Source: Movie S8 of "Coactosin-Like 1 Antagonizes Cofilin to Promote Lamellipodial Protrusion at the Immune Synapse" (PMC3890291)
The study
The authors lower COTL1 in Jurkat T cells (a human T cell line) with a short hairpin RNA, put back normal or mutant COTL1 from the same plasmid, and film actin and cell shape when the T cell receptor is engaged.

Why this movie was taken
It is one of a set of four spreading movies (empty vector, COTL1 depleted, depleted plus normal COTL1, depleted plus mutant). This is the mutant: COTL1 with R73E and K75E changes, made so that it cannot bind actin filaments. The cell was dropped onto glass coated with anti-CD3 antibody, which stimulates the receptor, at 37°C. Green is GFP-actin, stably expressed; red is mCherry from the plasmid, tagged to the mutant COTL1, and marks a transfected cell. By appearance, the panels are green (top left), transmitted light, DIC (top right), red (bottom left) and overlay (bottom right). Live confocal imaging near the glass; the methods give one time point every 20 s for 33 min, which fits the 100 frames. No clock is visible. Scale bar 10 µm.

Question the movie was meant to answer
How do the shape, contact area and actin of a T cell with only this mutant COTL1 put back change over time on the stimulating surface?

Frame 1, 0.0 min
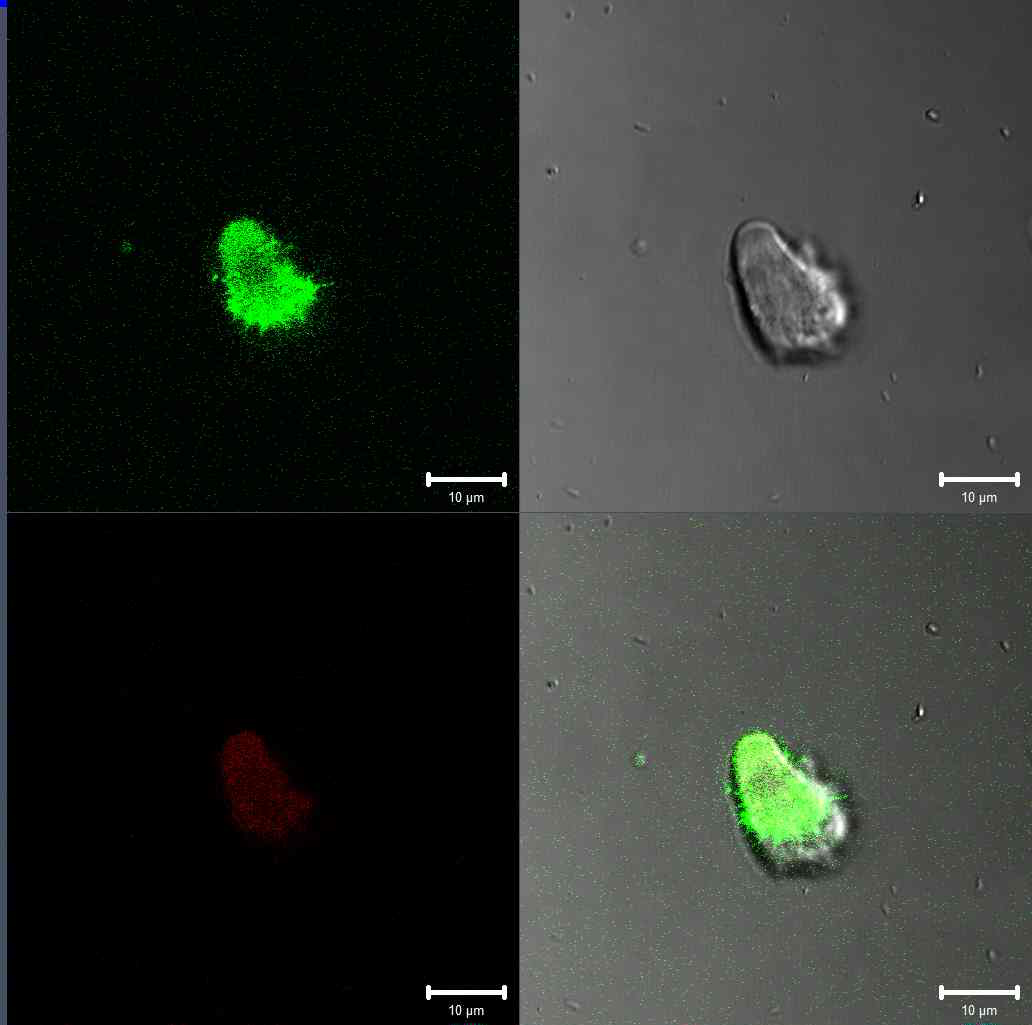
A Jurkat T cell reads the anti-CD3 on the glass as if it were an antigen-presenting cell. Receptor engagement normally signals through Lck, ZAP-70, LAT and SLP-76 to Vav, Rac and WAVE2. Arp2/3 then builds branched actin that pushes a thin lamellipodium outward, while retrograde flow and myosin pull filaments inward, so the cell flattens into a broad disc with a dense actin rim. COTL1 belongs to the ADF-homology family; it binds filaments and, in other work, competes with cofilin, which could protect leading-edge actin from disassembly. This cell has its own COTL1 lowered and carries a version that cannot bind filaments, so the test is whether spreading needs that binding.

The cell has already touched down but has not spread evenly. It is elongated, roughly 18 µm long, and one end and flank still stand thick and ruffled in DIC, beyond the GFP-actin footprint, so part of the body probably overhangs the glass. GFP-actin is densest along the footprint's broad end, where short spikes, probably filopodia, probe outward; no closed rim has formed. Weak, diffuse mCherry confirms that the cell expresses the mutant, with no obvious enrichment at the actin-rich edge. Time zero is the start of filming, so contact may have begun earlier.

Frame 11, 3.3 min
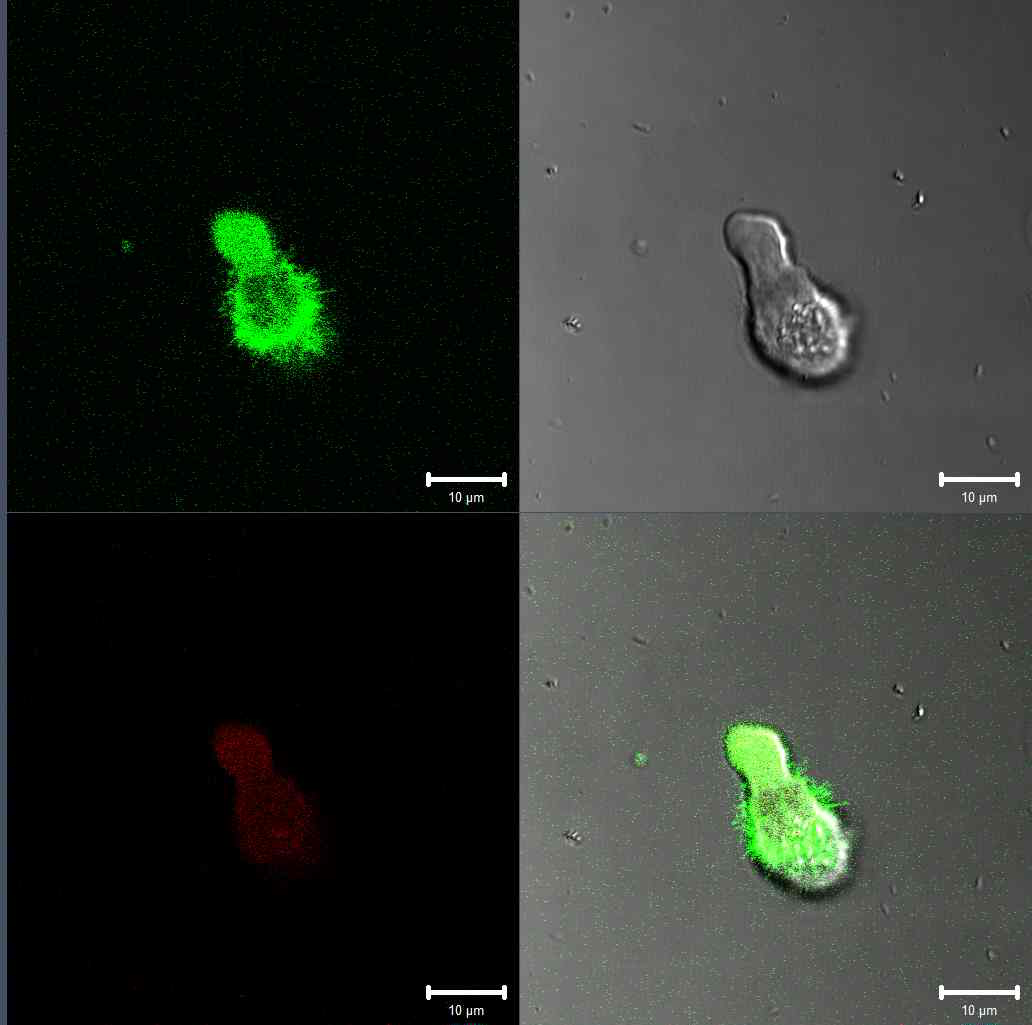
The cell is polarizing instead of flattening into a disc. It first drew in slightly and became more compact. By about 1.7 min its narrow end was pushing out a smooth lobe, and a waist now separates this lobe from the body, leaving the cell about 23 µm long. The body's footprint has extended under part of the overhanging end and organized into a spiky, nearly complete actin ring around a dimmer centre, densest away from the lobe. Mutant COTL1 shows no matching dim centre, so filaments, not cytoplasm, are sparse there. Receptor signalling therefore can still assemble peripheral actin here, but the ring stays about 12 µm across with no broad lamellipodium.

The lobe lacks spikes, and the coarse granules stay in the body. Mutant COTL1 is nearly twice as bright in the lobe as in the body, while GFP-actin is only about as bright in both. This fits a thick pocket of organelle-poor cytoplasm rather than a dense filament network. Probably cortical contraction drives cytoplasm into a weakly restrained end, although local Arp2/3-driven protrusion could also build it. One cell cannot show that lost COTL1 binding causes this shape.

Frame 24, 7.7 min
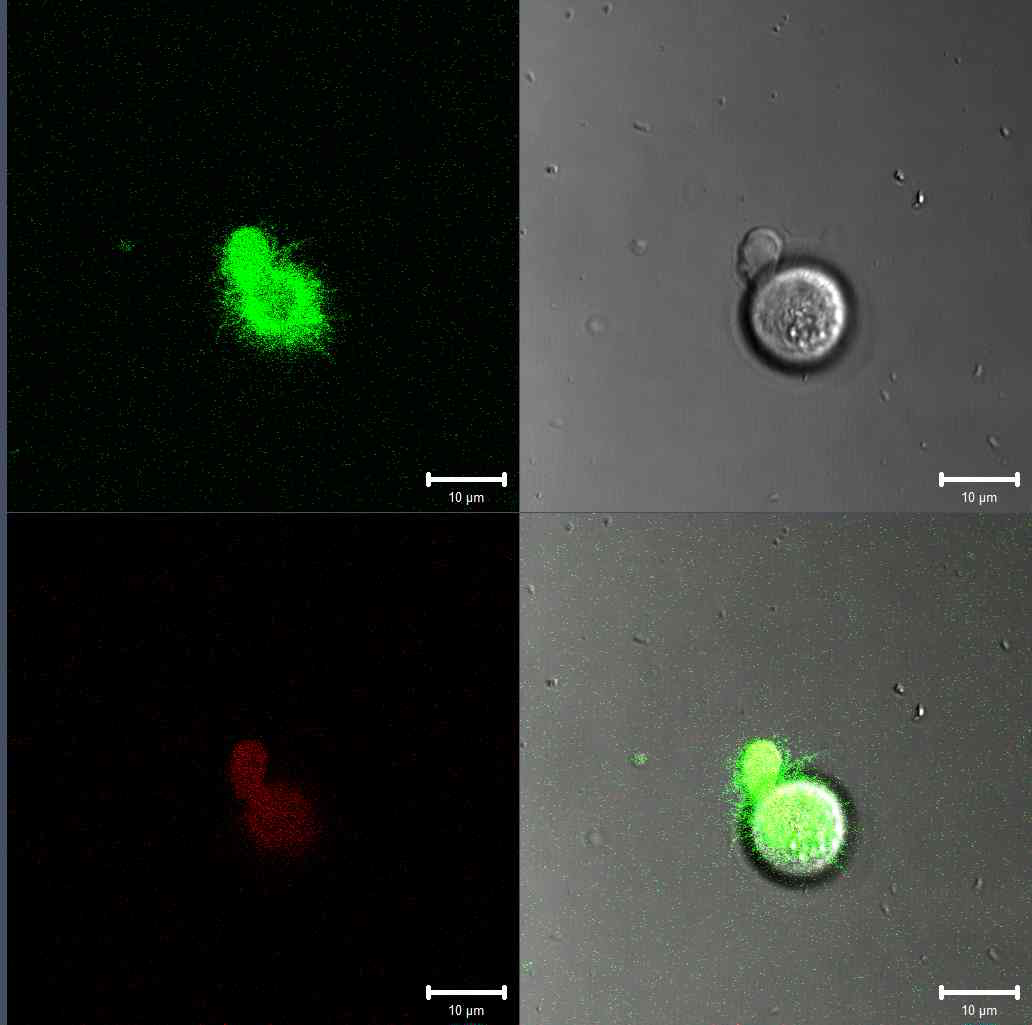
The cell is now rounding up rather than spreading, so contraction is outweighing adhesion and outward actin growth. Its neck narrows first. Between about 3.7 and 5.7 min the body also leans away from the lobe, and a hazy tongue of GFP-actin reaches 2-3 µm beneath it on that side before mostly drawing back. Between about 5.3 and 6.3 min the body draws into a near-sphere about 12 µm across, its granules gathered inside, and by 7.7 min the lobe has shortened to a small knob. Rising cortical tension, probably from RhoA-driven myosin II, would explain this, but weak attachment or light damage could also contribute.

The glass contact has not been lost: a spiky GFP-actin footprint persists, more compact and with a smaller dim centre. Fine actin processes flank the neck, beyond the rounded body. At least one is a growing filopodium, because between about 5.3 and 7 min it lengthens by roughly 2 µm over glass the cell had not covered, and curls. Others may be retraction fibres left where the membrane withdrew. Mutant COTL1 fills body and, more strongly, lobe without marking the actin edge. The shrinking lobe argues against it being a sustained Arp2/3-driven lamellipodium and fits a pressure-filled protrusion better, but does not prove it.

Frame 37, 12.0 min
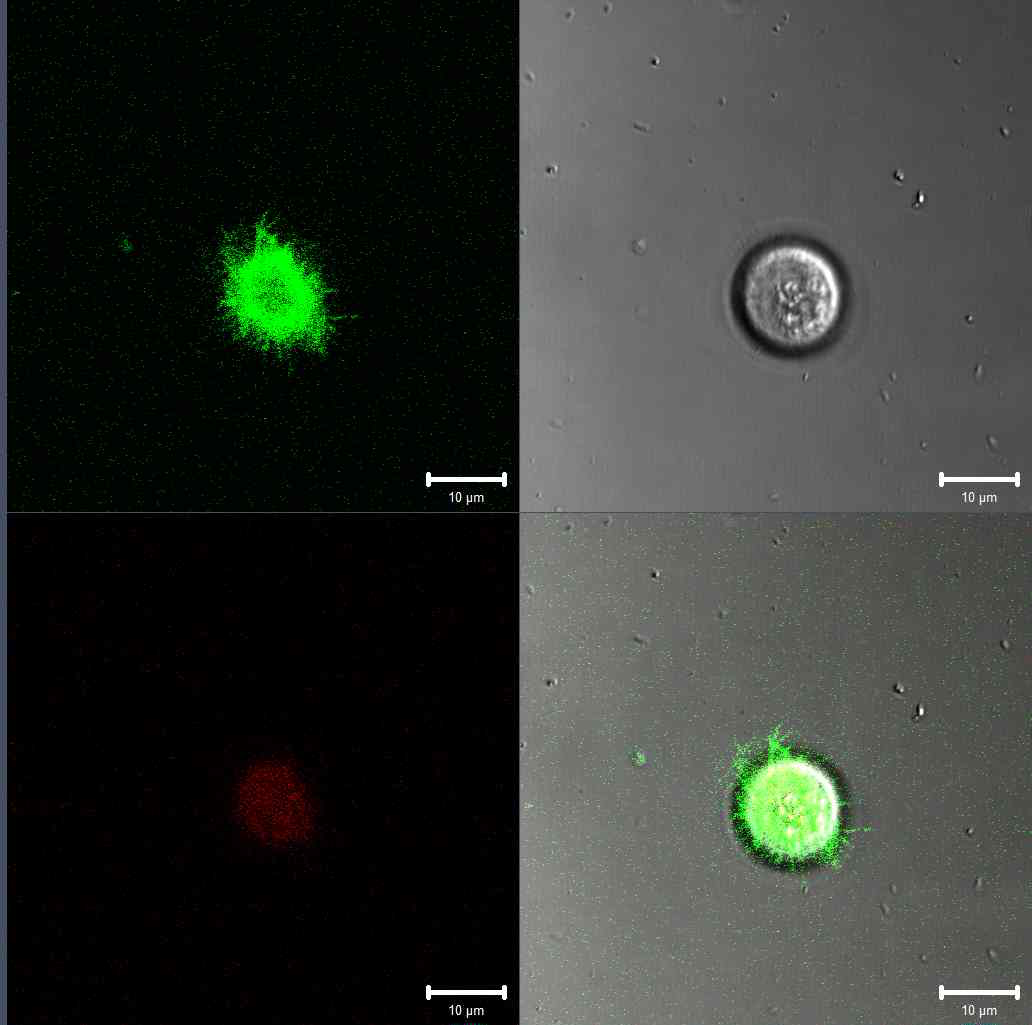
The cell finishes taking the lobe back, then holds as a rounded cell on a small adhesive footprint. The lobe shrinks to a nub by 8.3 min and is gone by about 8.7 min, its GFP-actin and mutant COTL1 merging with the body. This fast, complete return fits cytoplasm flowing back under tension, although disassembly of a real protrusion is not excluded. The sphere stays about 12 µm wide but shifts about 2.5 µm toward the former lobe. The ring's dim centre follows by only about 1.4 µm, and the footprint's far edge stays within about 0.4 µm. The body therefore recentres over a largely fixed contact, probably pulled by the retracting neck.

From 9 to 12 min the footprint does not widen, yet its actin is still active: spikes change length and position around it. A new process on a flank away from the lobe reaches beyond glass the cell had covered, so it is probably a filopodium. Spikes at the lobe's old site lie mostly inside the area the lobe once covered, which fits retraction fibres, although filopodia could grow there too. Receptor contact thus still seems to support spikes and a ring, but no lamellipodium. Mutant COTL1 remains diffuse.

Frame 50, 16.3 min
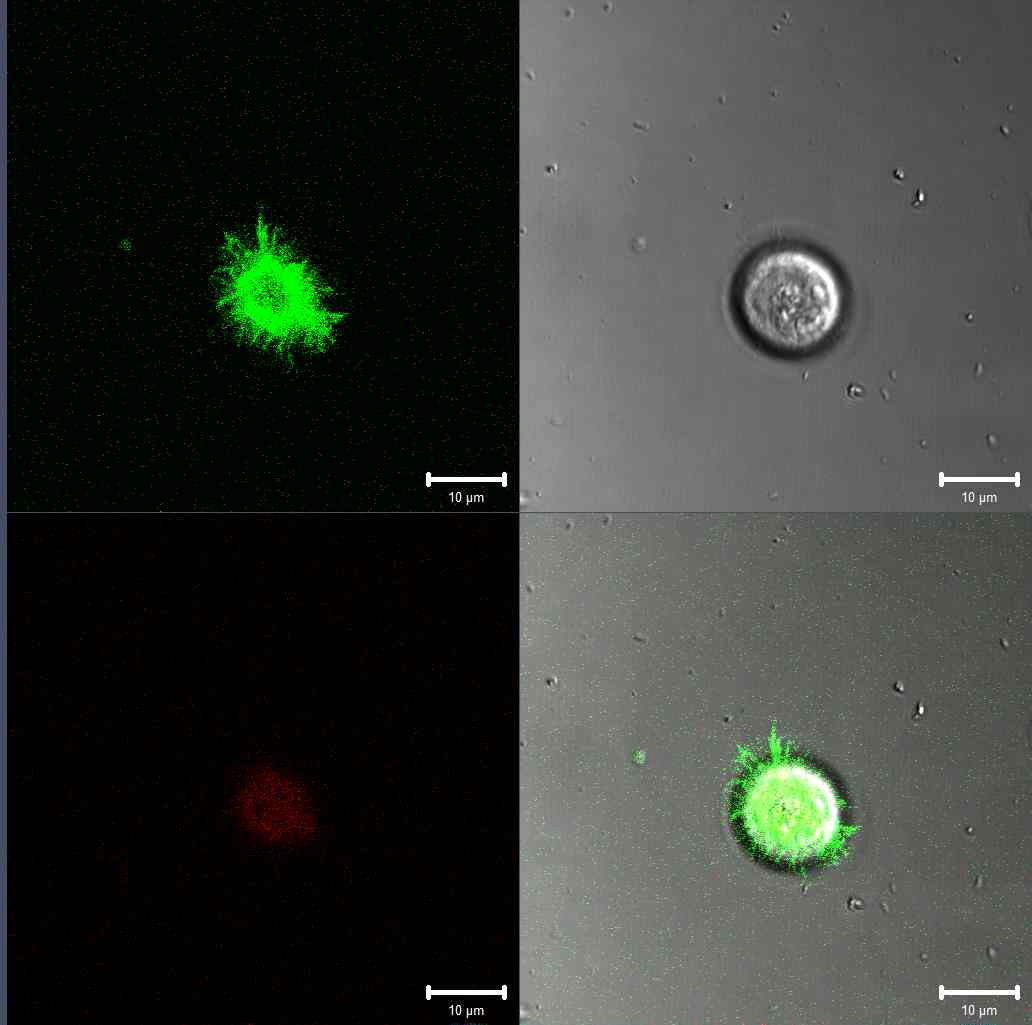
The cell has reached a near-stalemate: it stays a sphere about 12 µm across on a small contact, while actin at the contact edge keeps remodelling. GFP-actin spikes become coarser and more separate, especially in the tuft that reaches beyond the body. On another flank, a thin process already present at 12 min brightens and thickens by 13.3-14 min. By about 15 min it has shortened, and actin has filled in around its base, leaving a blunt, spiky corner that persists. This is probably a filopodium whose filaments bundled and whose base then gained a little branched actin or cortex, but a fibre drawn back into the cell could look similar.

The gain is only 1-2 µm and local, so actin assembly still does not become a lamellipodium or flatten the body. Mutant COTL1 reaches slightly into that corner but remains diffuse, as expected for cytoplasm filling it. The persistent ring and dim centre suggest continued contact signalling, although neither measures receptor activity directly.

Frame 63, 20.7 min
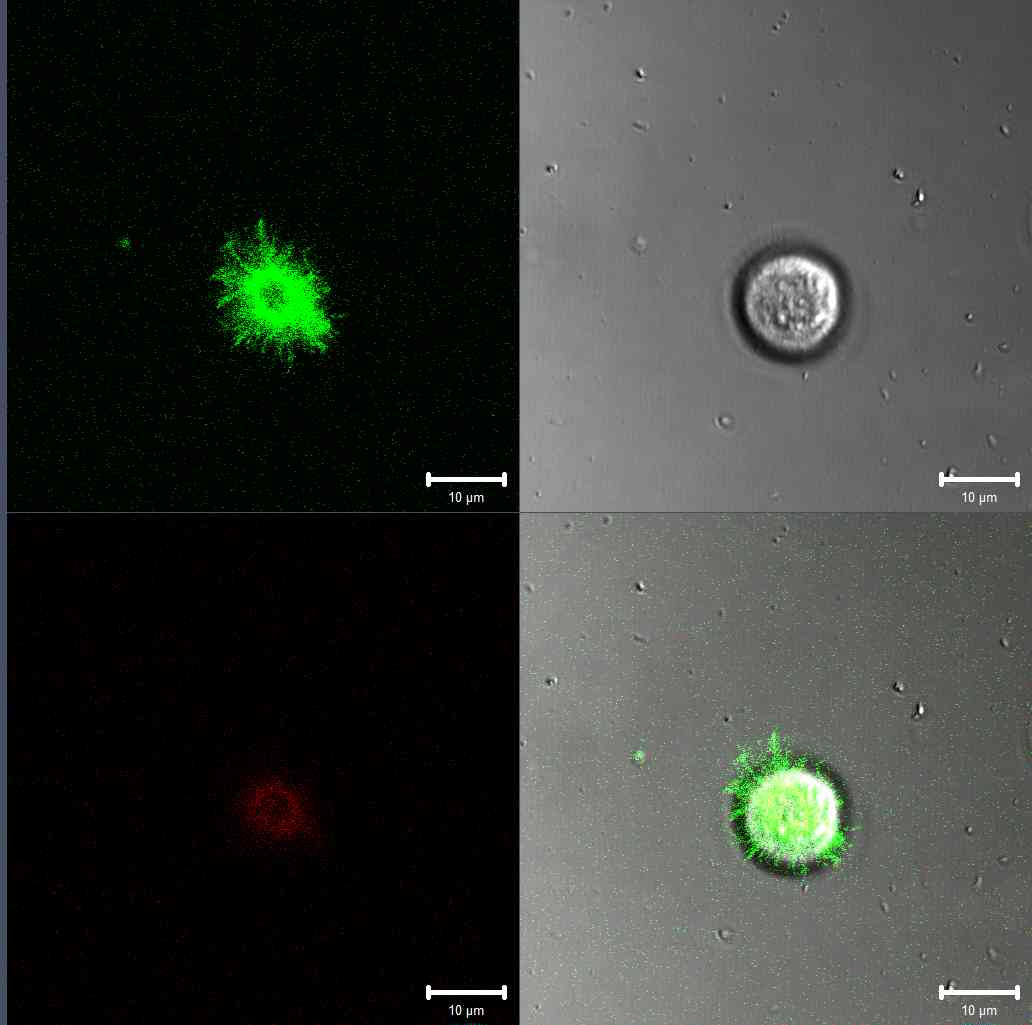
The cell stays stalled as a 12 µm sphere while its contact tightens: cortical tension still seems to outweigh outward growth. The ring's dim centre shrinks and sharpens to about 3 µm, mostly between 17.7 and 19.3 min, and the dense GFP-actin band is drawn closer around it. Spikes along the flanks now stand apart, with bare gaps between their bases. Probably inward flow and myosin gather filaments while tips stay attached to the anti-CD3. The long process at the blunt corner has shortened by 17 min, but the corner itself holds and its actin becomes somewhat denser, so that local gain was stable and did not spread.

Mutant COTL1 now shows a dim centre at the same place. It was nearly even there until about 17.7 min, while GFP-actin already had a gap, so the earlier gap was mainly a lack of filaments. The new loss, to about two thirds of the mutant's surrounding level, is different. Because this protein was made not to bind filaments, actin clearance alone would not readily explain it; an organelle or lifted membrane near the glass could exclude both proteins. The sharpened centre therefore cannot be read simply as signalling-driven actin clearance. The mutant's ring likewise probably reflects available cytoplasm rather than recruitment to actin.

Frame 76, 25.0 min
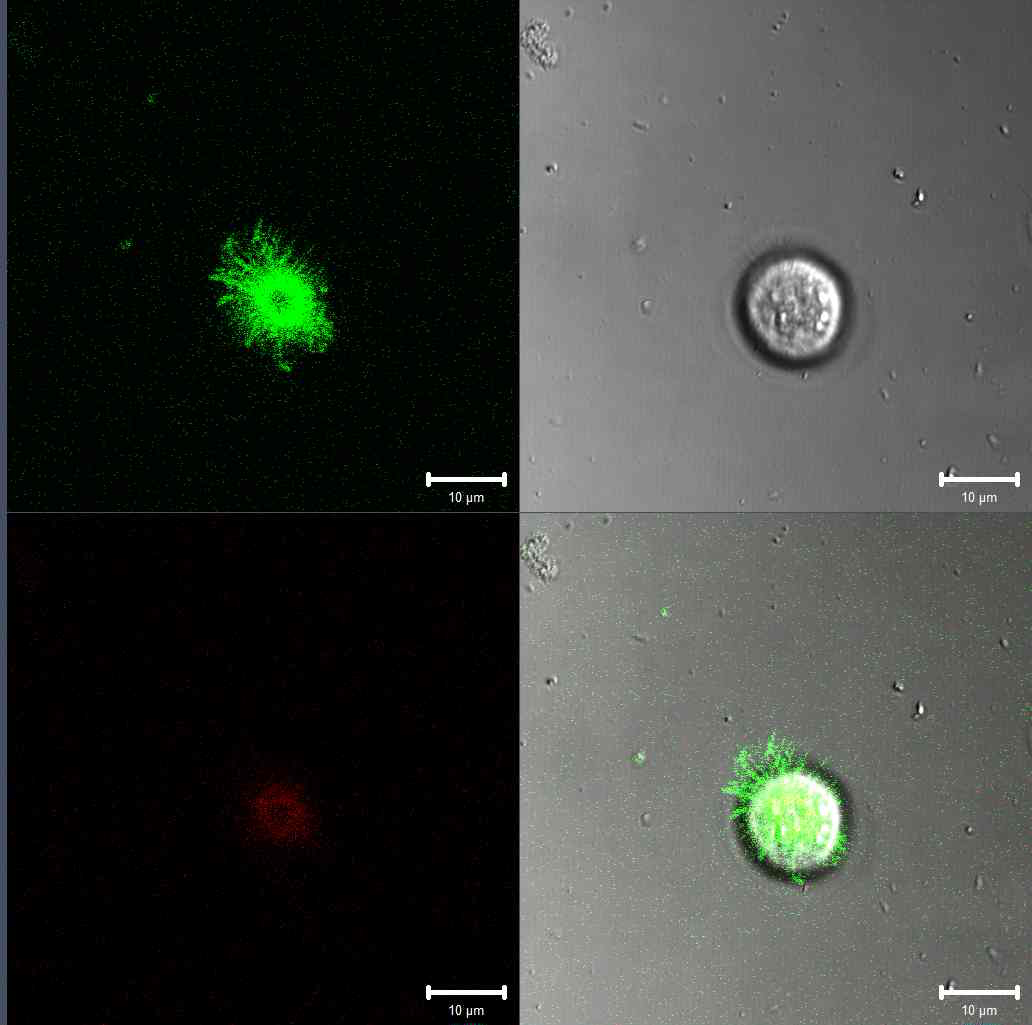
The cell is still stalled, and its contact is contracting around anchored spikes rather than spreading. The body stays a sphere about 12 µm across, while body and dense GFP-actin core together creep roughly 0.5-1 µm away from the large tuft. The tuft's tips hardly move, so its spikes look longer and the gaps between them open toward their bases. That favours retraction fibres, or filopodia stuck to the anti-CD3, over fresh outward growth. A process on another flank also keeps its tip in place, but its GFP-actin brightens by half to twofold from about 21.7 min as its shaft bends from side to side. It is therefore loading or bundling more actin without growing, as a tethered filopodium could.

The blunt corner keeps its outline but loses about a quarter to a third of its actin signal between about 21.3 and 22.7 min, so my earlier view of it as a stable gain was too strong. Inward flow or net disassembly could explain this. The dim centre narrows to about 2 µm in both proteins, but the mutant's centre stays about as dark relative to its surroundings. Whatever excludes cytoplasm from the glass there is shrinking or shifting, not yet gone. Mutant COTL1 remains diffuse, and no lamellipodium forms.

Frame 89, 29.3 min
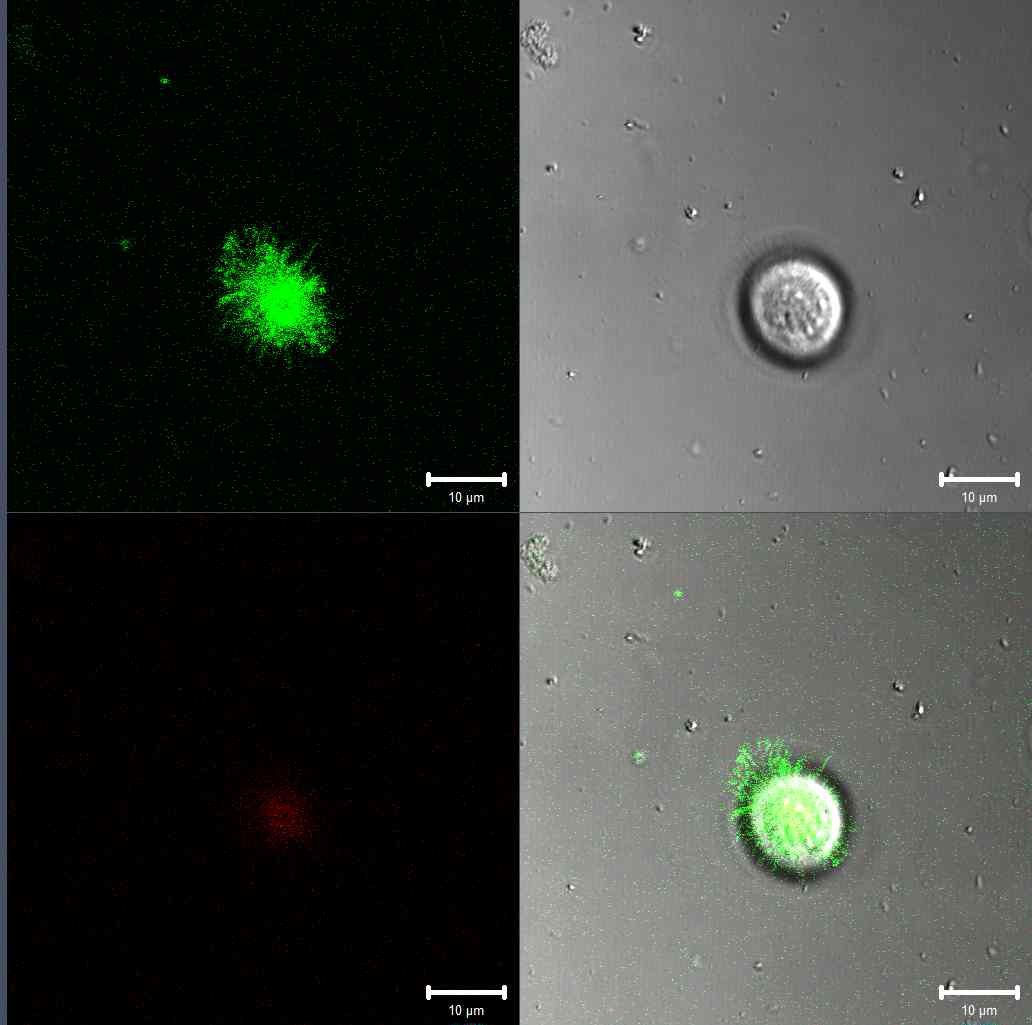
The cell is still stalled, and its contact is now losing some of its outer actin processes while the middle fills in. The isolated process that had held its tip in place stays put until about 26.3 min, then shortens by about 1.5 µm to a stub by 28.3 min; its attachment probably let go, or its actin disassembled. A faint strand shows at the same site again near 29 min. The longest spike of the large tuft loses its outer 1 µm between 28 and 28.7 min, but the neighbouring tuft tips hold and keep their actin, so anchoring fails spike by spike. Assembly has not stopped: a thin spike on the neighbouring flank, faint since about 25 min, brightens from 27 min and stands out by 28.7-29.3 min, probably as a filopodium gaining filaments.

The dim centre fills steadily and is almost closed to GFP-actin by 29.3 min. Mutant COTL1 fills the same place more slowly, with a shallow dip left. Refilling by a protein that should not bind filaments supports a displaced organelle or membrane settling back, rather than actin turnover alone, although slight focus drift could contribute. The body remains a 12 µm sphere without a lamellipodium.

